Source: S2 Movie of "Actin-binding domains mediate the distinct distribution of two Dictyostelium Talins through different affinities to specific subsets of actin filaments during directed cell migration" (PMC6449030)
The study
The authors express fluorescently tagged talin A, talin B and pieces of them in Dictyostelium cells, and ask where each protein sits in migrating cells and which parts of the protein set that location.

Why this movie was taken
It is one of a set filming different C-terminal talin fragments in the same way. The cells are starved talin B-null cells migrating in an aggregation stream. They express GFP-I/LWEQ(talB)-PRR-VHP: GFP fused to the C-terminal region of talin B (residues 2225 to 2614), made of the I/LWEQ domain, a short proline-rich region and a villin headpiece domain. Talin B-null cells were used so that the fragment could not pair or compete with normal talin B. The single grey channel is GFP fluorescence, seen by confocal microscopy; brighter means more of the fragment. One panel, 19 frames, 5 s apart, with a printed clock (min:s) from 00:00 to 01:30. A 20 µm scale label is printed at the top right of the first frame. The direction of migration is not marked.

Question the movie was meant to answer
Where in migrating, streaming cells is this talin B fragment found, and does its distribution change over time?

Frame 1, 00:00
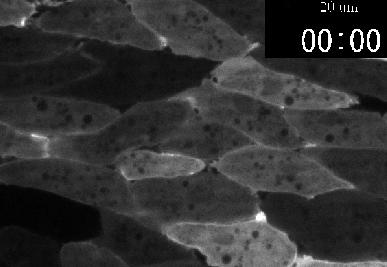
Starvation has turned these Dictyostelium amoebae into streaming cells: elongated, roughly parallel and packed end to end and side to side. In such streams, cells are known to follow cAMP relayed by their neighbours, with actin polymerisation pushing the front, myosin II contracting the rear and adhesion molecules holding cells together. Talins link membrane and adhesion proteins to actin. This fragment lacks talin B's N-terminal FERM region but keeps the I/LWEQ domain, which binds F-actin in other talins, and a villin headpiece, often another actin-binding module. The experiment therefore asks whether the C-terminal end alone can find a particular part of the actin cortex, without full-length talin B to pair with.

At this moment much of the fragment is spread through the cytoplasm, which vacuoles and other organelles exclude as dark holes. A smaller share lines the cortex as a thin rim, and some is concentrated in short, intense patches at cell tips, corners and end-to-end contacts. Cytoplasmic brightness varies widely between cells, probably reflecting expression level, yet patches also occur on dim cells, so high expression alone does not explain them. Where two cells touch, either or both cortices could contribute. Without movement, I cannot yet say whether the patches mark fronts or rears.

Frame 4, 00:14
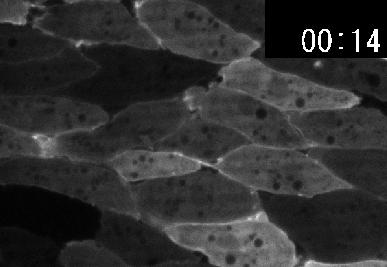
The fragment's patches turn over within seconds, so they are probably bound to short-lived cortical actin rather than to a fixed adhesion or cap. The brightest patch is a blunt protrusion on the shoulder of the highly expressing cell near the bottom. It stays intense for about 10 s while spreading a little along the cell's edge, then fades sharply by 00:14; the protrusion itself remains, now filled with ordinary cytoplasm and fragment-rich mainly along its edge. The patch between the two uppermost cells also fades, while a new one builds along the underside of the left cell of that pair.

Several patches occupy parts of the surface that are changing shape. A central cell pushes out an irregular, fragment-rich lobe at one end, and the patch at the left-hand end-to-end contact spreads from a narrow band into a broader zone. The gap beside the small bright cell is now crossed by a thin, fragment-rich link to its neighbour, though I cannot tell which cell made it. By contrast, a rounded cell end at the left retracts with no intense patch. This favours protrusion over rear enrichment, but polarity remains unsettled. The diffuse pool and thin rim persist.

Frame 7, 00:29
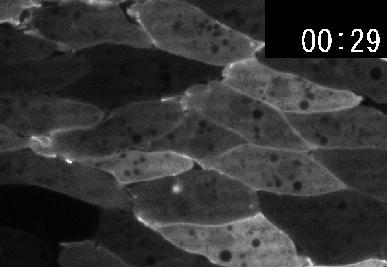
The stream's polarity is becoming readable: cells in the leading, left-hand part are advancing leftward, and the fragment concentrates mainly at their fronts, while bodies farther back have barely shifted. Rounded right-hand ends at the left withdraw without strong patches. In the lower stream, one such rear pulls back as a fragment-rich edge builds on the end facing it, which looks like a follower's front moving into the space, though either of two touching cells could own it.

The small bright cell now pushes a narrow leading process forward between its neighbours, with an intense fragment spot at or near its tip, while its rear recedes. The link behind stays with the next cell, suggesting that this follower made it. The central lobe carries a thin, fragment-rich spike, probably a filopodium, and the left-hand patch hollows into a ring, perhaps a folded or cup-shaped protrusion. These sites fit binding to newly assembled protrusive actin, which this movie does not label.

Exceptions remain: two right-hand tips in the upper stream stay bright, and the fading patch on the highly expressing cell lies on its upper shoulder toward the rear. A spot also appears and brightens inside a dim lower cell, perhaps endocytic or ventral actin.

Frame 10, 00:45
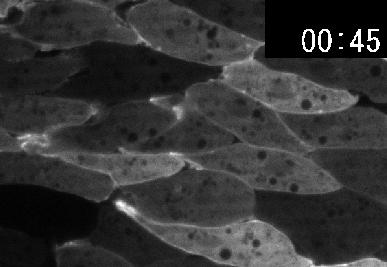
Fronts of the streaming cells are extending, with fragment-rich actin probably assembling at their tips. In the lower stream, the rear of the cell ahead rounds up and withdraws without an intense patch, and the fragment-rich edge behind it grows into a thick, bright tip that advances into the vacated space. It is now continuous with the tapered end of the highly expressing cell, so that cell probably owns it. The small bright cell's leading process, meanwhile, fills with cytoplasm, having reached forward about half a body length in roughly 30 s; its intense spot spreads and fades to little more than a rim. Fragment thus leaves a protrusion as it becomes cell body.

The left-hand ring moves forward and becomes folded. The central spike broadens into a wedge, and a second compact patch has formed behind it where three cells meet, so the cell below could own that one. The follower behind the small bright cell keeps a fragment-rich lobe in their gap. The front of the uppermost right cell loses its patch, so enrichment comes and goes with local activity.

The internal spot fades over about 15 s, fitting transient endocytic or ventral actin. The two bright upper-stream rear tips dim only slightly, and a patch appears at a retracting rear on the left, where a follower's front could contribute.

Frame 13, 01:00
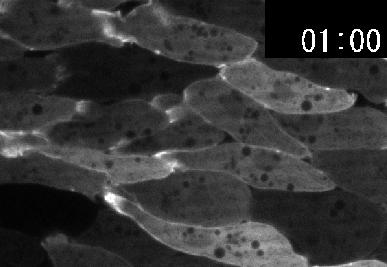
The streaming cells keep renewing their protrusive fronts, and the fragment seems to follow the newest actin rather than staying on membrane already extended. The uppermost right cell, which had lost its front patch, regains one within about 5 s; over the next 10 s it spreads into a broad, forked edge pushing into the space left by the cell ahead. The highly expressing cell's bright tip widens and advances, while the neck behind it returns to ordinary cytoplasmic brightness between cortical rims. This fits rapid unbinding or actin disassembly behind an advancing edge. The bright upper-stream cell also begins a patch at its leading tip.

The central wedge opens into a rounded, rim-bounded bulge, and the patch beside it stays bright. I cannot read this as the central cell filling its own protrusion: a bright rim separates the bulge from that cell's rounded front, and the bulge's interior is as dim as the cell below, which may be its owner.

The follower behind the small bright cell widens and brightens its front as that cell's rear recedes. A faint, ragged patch forms where a very dim cell meets the one ahead, so enrichment does not need high expression. The patch at the retracting left-hand rear persists, its ownership still unclear.

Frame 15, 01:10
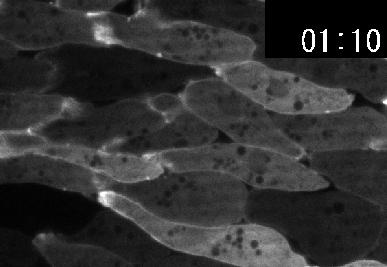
The streaming cells keep fragment-rich edges where fronts are advancing, and lose the signal just behind them. The uppermost right cell's forked edge consolidates into a compact block as it moves forward, and the highly expressing cell keeps a blunt bright cap while its neck fills with cytoplasm. This again fits fragment release as protrusive actin disassembles or matures into ordinary cortex. At the far left the ring opens into a dimmer, rim-bounded pocket as its bright leading edge leaves the field. The pocket is brighter than the dim cell behind it and rimmed off from it, so I cannot say whose cytoplasm fills it. The patch beside the central bulge shrinks to small spots.

At the left-hand retracting rear, the patch fans back over the follower's side and moves forward with the contact, making the follower its likelier owner. The follower behind the small bright cell advances even as its patch dims, so strong enrichment is not needed at every moment of advance. The cell below the central one holds a fragment-rich streak at its own leading tip.

Two bright patches now enter from the right. One is at a cell contact; the other tips a cell entering an open gap behind the bright upper-stream cell, where no touching neighbour can account for it.

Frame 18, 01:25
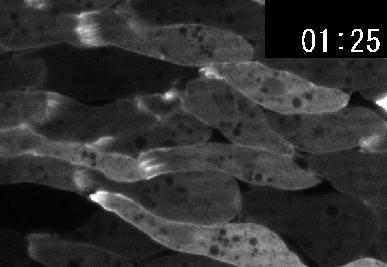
The streaming cells are renewing fragment-rich fronts, and patch loss in one cycle does not stop the next. The follower behind the small bright cell, whose patch had dimmed, rebuilds it within about 5 s; by 01:20 the fragment fans into several streaks, and the front advances as the cell ahead withdraws. The uppermost right cell's block becomes a similarly ribbed band. The ribs are probably actin bundles or membrane folds.

The bright upper-stream cell strengthens the patch at its leading tip and pushes it forward, while its rear lacks a strong patch. The cell behind it enters the open gap with an intense leading tip, the clearest front in view because no neighbour touches it. In the lower stream, a patch grows against a retracting rear; the dim follower's cytoplasm now reaches up to it through a narrow neck, so it is probably that follower's front. The highly expressing cell keeps its advancing cap, whereas the dim cell at the lower left broadens its front and its tip patch thins to a rim, again fitting release as protrusions mature.

A new spot grows within about 10 s where the upper edge of the bulge meets the central cell's rounded front, so it may be that cell's own renewed front rather than a side protrusion. The bulge's interior darkens toward the brightness of the cell ahead, so its identity stays unsettled.

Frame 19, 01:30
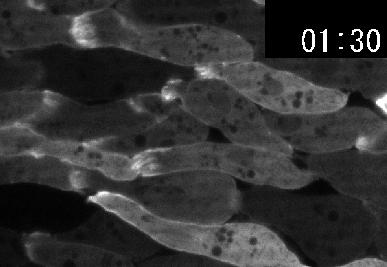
The streaming cells are still pushing fragment-rich fronts leftward as the movie ends. The spot between the bulge and the central cell's rounded front opens within 5 s into a curved, bright-rimmed lobe with a separate streak above it, reaching into the gap beside the very dim cell. This supports a new protrusion, as likely made by the central cell as by the owner of the bulge. The bulge's own leading patch moves forward while its interior stays dim, so its owner remains uncertain.

The uppermost right cell's band bows into a convex edge, and the follower's streaks curve around its advancing tip, as expected if the actin network is being reshaped. The highly expressing cell's cap thins toward its tip and rim, probably through release behind the edge. The cell entering the open gap keeps its intense leading tip.

Over 90 s, this C-terminal fragment favours transient protrusive fronts over retracting rears, alongside a persistent cytoplasmic pool and thin cortical rim. Binding to new actin is the likely explanation, but without an actin marker it remains an inference. The hazy patch at one lower rear caps the dim follower's narrow neck, so it probably belongs to that follower.

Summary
The starved cells advance leftward in a stream, each pushing its front into space vacated by the cell ahead. The talin B fragment exchanges between a cytoplasmic pool, a thin cortical rim and transient bright patches, probably by binding newly assembled actin. At 00:00 patches occupy tips, contacts and one cell's shoulder, with polarity unclear; by 00:14 they are turning over. By 00:29 leftward advance is readable at the left, and rounded rears mostly withdraw without strong patches. From 00:14 to 00:45 the small bright cell extends a narrow process whose bright spot fades as cytoplasm fills it. From 00:29 to 00:45 the highly expressing cell builds a bright edge into an advancing tip, which widens by 01:00 and keeps a cap at 01:10 while its neck fills. The uppermost right cell loses its front patch by 00:45, regains and broadens it by 01:00, then carries a compact block (01:10) that bows into a ribbed edge (01:30). The follower of the small bright cell dims at 01:10 but rebuilds a streaked front by 01:20. Fragment is thus lost behind advancing fronts and renewed at them.

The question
The fragment concentrates mainly at protruding fronts of streaming cells, above a persistent cytoplasmic pool and thin rim. Its distribution changes within 5 to 15 s: patches appear, broaden, advance and fade, while the front preference persists. Frames 01:00, 01:10 and 01:30 show this best; the cell entering an open gap (01:10 to 01:30) is least ambiguous, because no neighbour touches its bright tip. The answer is only partial where touching cells share a bright contact, and there are exceptions at rear tips and a rearward shoulder (00:00 to 00:29). Since these cells lack talin B, pairing with it is not required, though talin A is not excluded. Actin binding remains inferred. This movie alone cannot show which domain sets location, but in the study's companion movies the I/LWEQ domain alone outlines the cortex and is brightest at trailing ends, whereas PRR-VHP alone marks leading tips above a cytoplasmic pool. That points to PRR-VHP as the front-directing part. Membrane folding could still contribute to brightness.

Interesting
1. Followers' fronts brighten and advance as the rear ahead withdraws (highly expressing cell, 00:29 to 01:00). Contact or local cAMP might trigger protrusion, or freed space might merely permit it. I am fairly sure of the coincidence, not the cause. Mix differently labelled cells, image actin and cAMP reporters, and compare adhesion mutants.

2. Front enrichment comes and goes, and one follower advances while its patch dims (01:10). Actin may assemble in pulses, with pressure or existing actin sustaining advance between them. Confidence is moderate, because patches could leave the focal plane. Fast volumetric imaging with an actin marker, plus photobleaching, would separate assembly from fragment exchange.

3. Two fronts show streaks or ribs at 01:20 to 01:30. The fragment may prefer bundled filaments, or membrane may be folded against the cell ahead. The streaks are clear, but their nature is uncertain. Super-resolution actin imaging with a membrane marker, and versions with a mutated villin headpiece or lacking the proline-rich region, would test this.

